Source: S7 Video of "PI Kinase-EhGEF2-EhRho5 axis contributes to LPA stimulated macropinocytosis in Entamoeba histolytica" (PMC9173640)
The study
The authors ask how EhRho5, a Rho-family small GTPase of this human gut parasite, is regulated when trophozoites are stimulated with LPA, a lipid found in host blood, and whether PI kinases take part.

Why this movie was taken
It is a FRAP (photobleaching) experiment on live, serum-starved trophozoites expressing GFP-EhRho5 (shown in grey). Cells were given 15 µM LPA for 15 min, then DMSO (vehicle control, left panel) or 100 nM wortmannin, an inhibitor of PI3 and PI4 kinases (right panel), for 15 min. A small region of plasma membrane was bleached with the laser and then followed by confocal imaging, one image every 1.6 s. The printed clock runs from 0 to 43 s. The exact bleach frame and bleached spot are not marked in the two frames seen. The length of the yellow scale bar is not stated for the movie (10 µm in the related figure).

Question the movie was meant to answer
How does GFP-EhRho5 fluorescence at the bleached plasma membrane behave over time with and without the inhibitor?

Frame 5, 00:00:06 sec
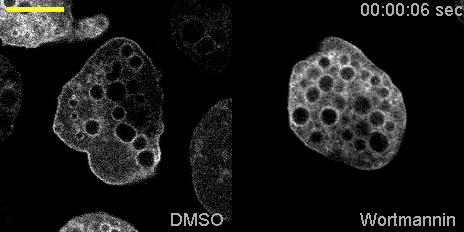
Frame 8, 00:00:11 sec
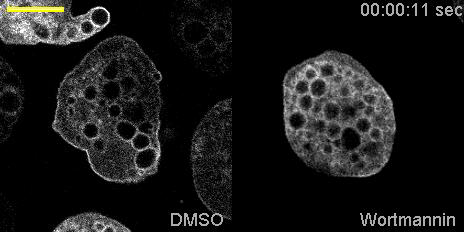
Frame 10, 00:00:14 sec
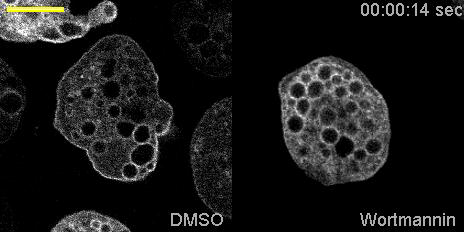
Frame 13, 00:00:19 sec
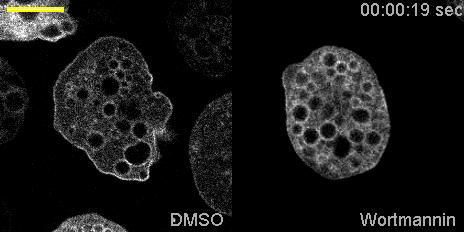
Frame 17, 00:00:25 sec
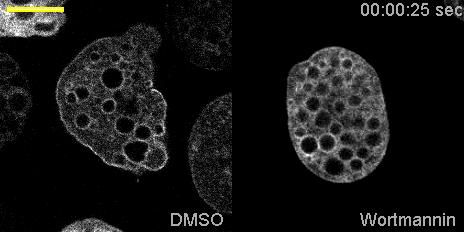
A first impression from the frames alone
Vacuoles from the bleach zone seem to stay rimless after the cytosol around them has refilled, suggesting slow EhRho5 exchange on vacuole membrane. Frames show the largest vacuole near the wortmannin cell's bleached end keeping little or no GFP-EhRho5 rim from about 11 to 25 s, although the surrounding cytosol is nearly even by 19 s and a neighbouring vacuole has a bright, continuous rim. A dark central vacuole in the DMSO zone also has a much weaker rim than vacuoles outside the zone. Inference: if these vacuoles were bleached, EhRho5 on vacuoles exchanges with the cytosol more slowly than EhRho5 on the plasma membrane, so it may be a trapped, long-lived pool. The rimless vacuole would then act as an accidental pulse-chase marker. Alternative: it is a vacuole type that never carried EhRho5, or its widest section is out of focus.

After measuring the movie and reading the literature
Faint vacuole rims do not show trapped protein
One vacuole in the drug-treated amoeba has a faint fluorescent rim after bleaching, but it was out of focus at the bleach and other vacuoles in that cell were as faint beforehand; the second vacuole and all four deliberately bleached ones regained rims, some a few seconds after the cytosol, so a trapped pool is not shown.

Two tests decide this claim. The first, following a vacuole in focus from before to after the bleach, cannot be run for the wortmannin vacuole and comes out against the claim for the DMSO vacuole. The second, bleaching a chosen vacuole, was done by the authors: 0 of 4 bleached vacuoles in the two movies stay rimless.

The first reader saw vacuoles lacking a GFP-EhRho5 outline after the cytosol had refilled and proposed a long-lived pool on vacuole membrane. In the wortmannin cell the large vacuole of frames 8-16 does have a weak rim, 1.18-1.36 times cytosol against 1.60-2.22 for a neighbour. But it is an unfocused shadow until frame 6 and sharpens only at frames 7-8. Before bleaching, 7 of 25 vacuoles in that cell were at or below its mean ratio, 1.24, though only 1 of the 6 largest was. A faint rim needs no bleaching; that this one was unbleached is inference.

In the DMSO cell the central vacuole starts with a rim (1.96), falls to 1.08-1.28 in frames 10-13 with cytosol already level, and is back at 1.84 by frame 17. The claim that it stays rimless is wrong, but a delay of about 5-10 s is real in the pixels. Its visible radius grows as the rim returns, and one of two nearby vacuoles dips in the same frames, so section change and exchange delay cannot be separated.

The deliberate bleaches agree with a short delay at most. In S8 with wortmannin the rim trails the cytosol, recovering by about 6-11 s depending on the ring used. S8 DMSO and S3 LPA rims rise together with cytosol; S3 unstimulated seems to lag, but its ring is contaminated by dark neighbours. One of three measurable vacuoles, S8 DMSO, ends with less rim than cytosol recovery (0.48 against 0.63), which leaves room for a small slow fraction. S2 holds 1 large vacuole without a rim before and outside any bleach.

The paper already plots this: half-times of 3.6 s (DMSO) and 9.4 s (wortmannin) on vacuoles against 3.6 and 6.2 s at the plasma membrane, plus a slow component of tens of seconds. S2 Table repeats several rows, so the 9.4 s is less secure than printed.

Seen: variable rims, a transient loss in one DMSO vacuole, and recovery in 4 of 4 bleached vacuoles. Untested: why rims differ. The trapped-pool reading is not supported by these two vacuoles; the milder reading, exchange slower by seconds, is published. Whether large rimless vacuoles form a class remains open and would need z-stacks with a vacuole marker.

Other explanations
1. Trapped, long-lived pool on these vacuoles (about 7%). For: weak wortmannin rim over 14 s; S8 DMSO shortfall (0.48 against 0.63). Against: DMSO rim back by 25 s; 4 of 4 circled vacuoles recover. The required test, one vacuole followed in focus from before to after the bleach, cannot be run for the wortmannin vacuole and comes out against for the DMSO one.
2. Exchange slower than cytosol refill by seconds up to about 10 s (about 50% as contributor in the DMSO cell; about 20% as main cause in the wortmannin cell). For: DMSO lag, S8 wortmannin lag, S3 unstimulated lag, published half-times. Against: the DMSO rise comes in a step at frames 13-17 with growing radius, and D_left, left of the zone, also dips (1.61, 1.24, 1.57 in frames 8, 11, 14), although D_mid does not (1.80, 1.75, 1.97), so the focal account is not clean. In S8 DMSO and S3 LPA rim and cytosol rise together.
3. Separate vacuole class with little EhRho5 (about 25% for the wortmannin vacuole; part of the best explanation). For: 1 S2 SS vacuole. Against: other large vacuoles are rimmed (S3 SS 1.79, S8 DMSO 1.43; S2 LPA 1.28).
4. Display artefact (under 5%): a neighbour in the same frames is brightly rimmed. Few pixels are near saturation (232 in frame 1, printed text included).

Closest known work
Nearest, opened: PMC9173640 (source). Same protein, drug and cells; single vacuoles bleached on purpose, recovering in seconds. Differs: no comment on accidentally bleached or rimless vacuoles. What is left as new is only that rim strength varies widely among vacuoles of one cell, 1.10-1.78 in one cell.
PMC2965673 (opened, passages): Rac1 FRAP in Candida at plasma membrane and nucleus; same family and method, no vacuole membrane.
PMC6646525 (abstract in search only, not opened): review of Rho GTPases on endomembranes.
EhRab35 vacuolar FRAP exchange in E. histolytica: seen only as an abstract inside the reviewers' response; the paper was not found in searches 23 and 30.

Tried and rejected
My earlier wording that bleached rims return as fast as the cytosol was too strong and is withdrawn: re-measurement shows a lag in S8 wortmannin and perhaps S3 unstimulated. The first fit (per-sector maximum) inflates rims in noise; replaced by a median radial profile with cytosol control. DMSO ratios in frames 4-7 (1.84-2.91) are dropped because the ring straddles the bleach gradient. S3 unstimulated ratios (2.5-6.5) are inflated by dark neighbours in the ring; some S3 LPA values in a check were masked by the overlay circle, re-measured in a check. Ratios depend on the ring: S8 wortmannin pre-bleach is 1.50 in a check and 1.24 in a check. Frame 2 fits of circled vacuoles lock onto the overlay circle and are not trusted, so a check fractions use a poor zero. S8 dark irregular object not measurable (nan). S8 DMSO ratios fall to 1.15-1.28 in frames 17-22 as the vacuole moves; unexplained.

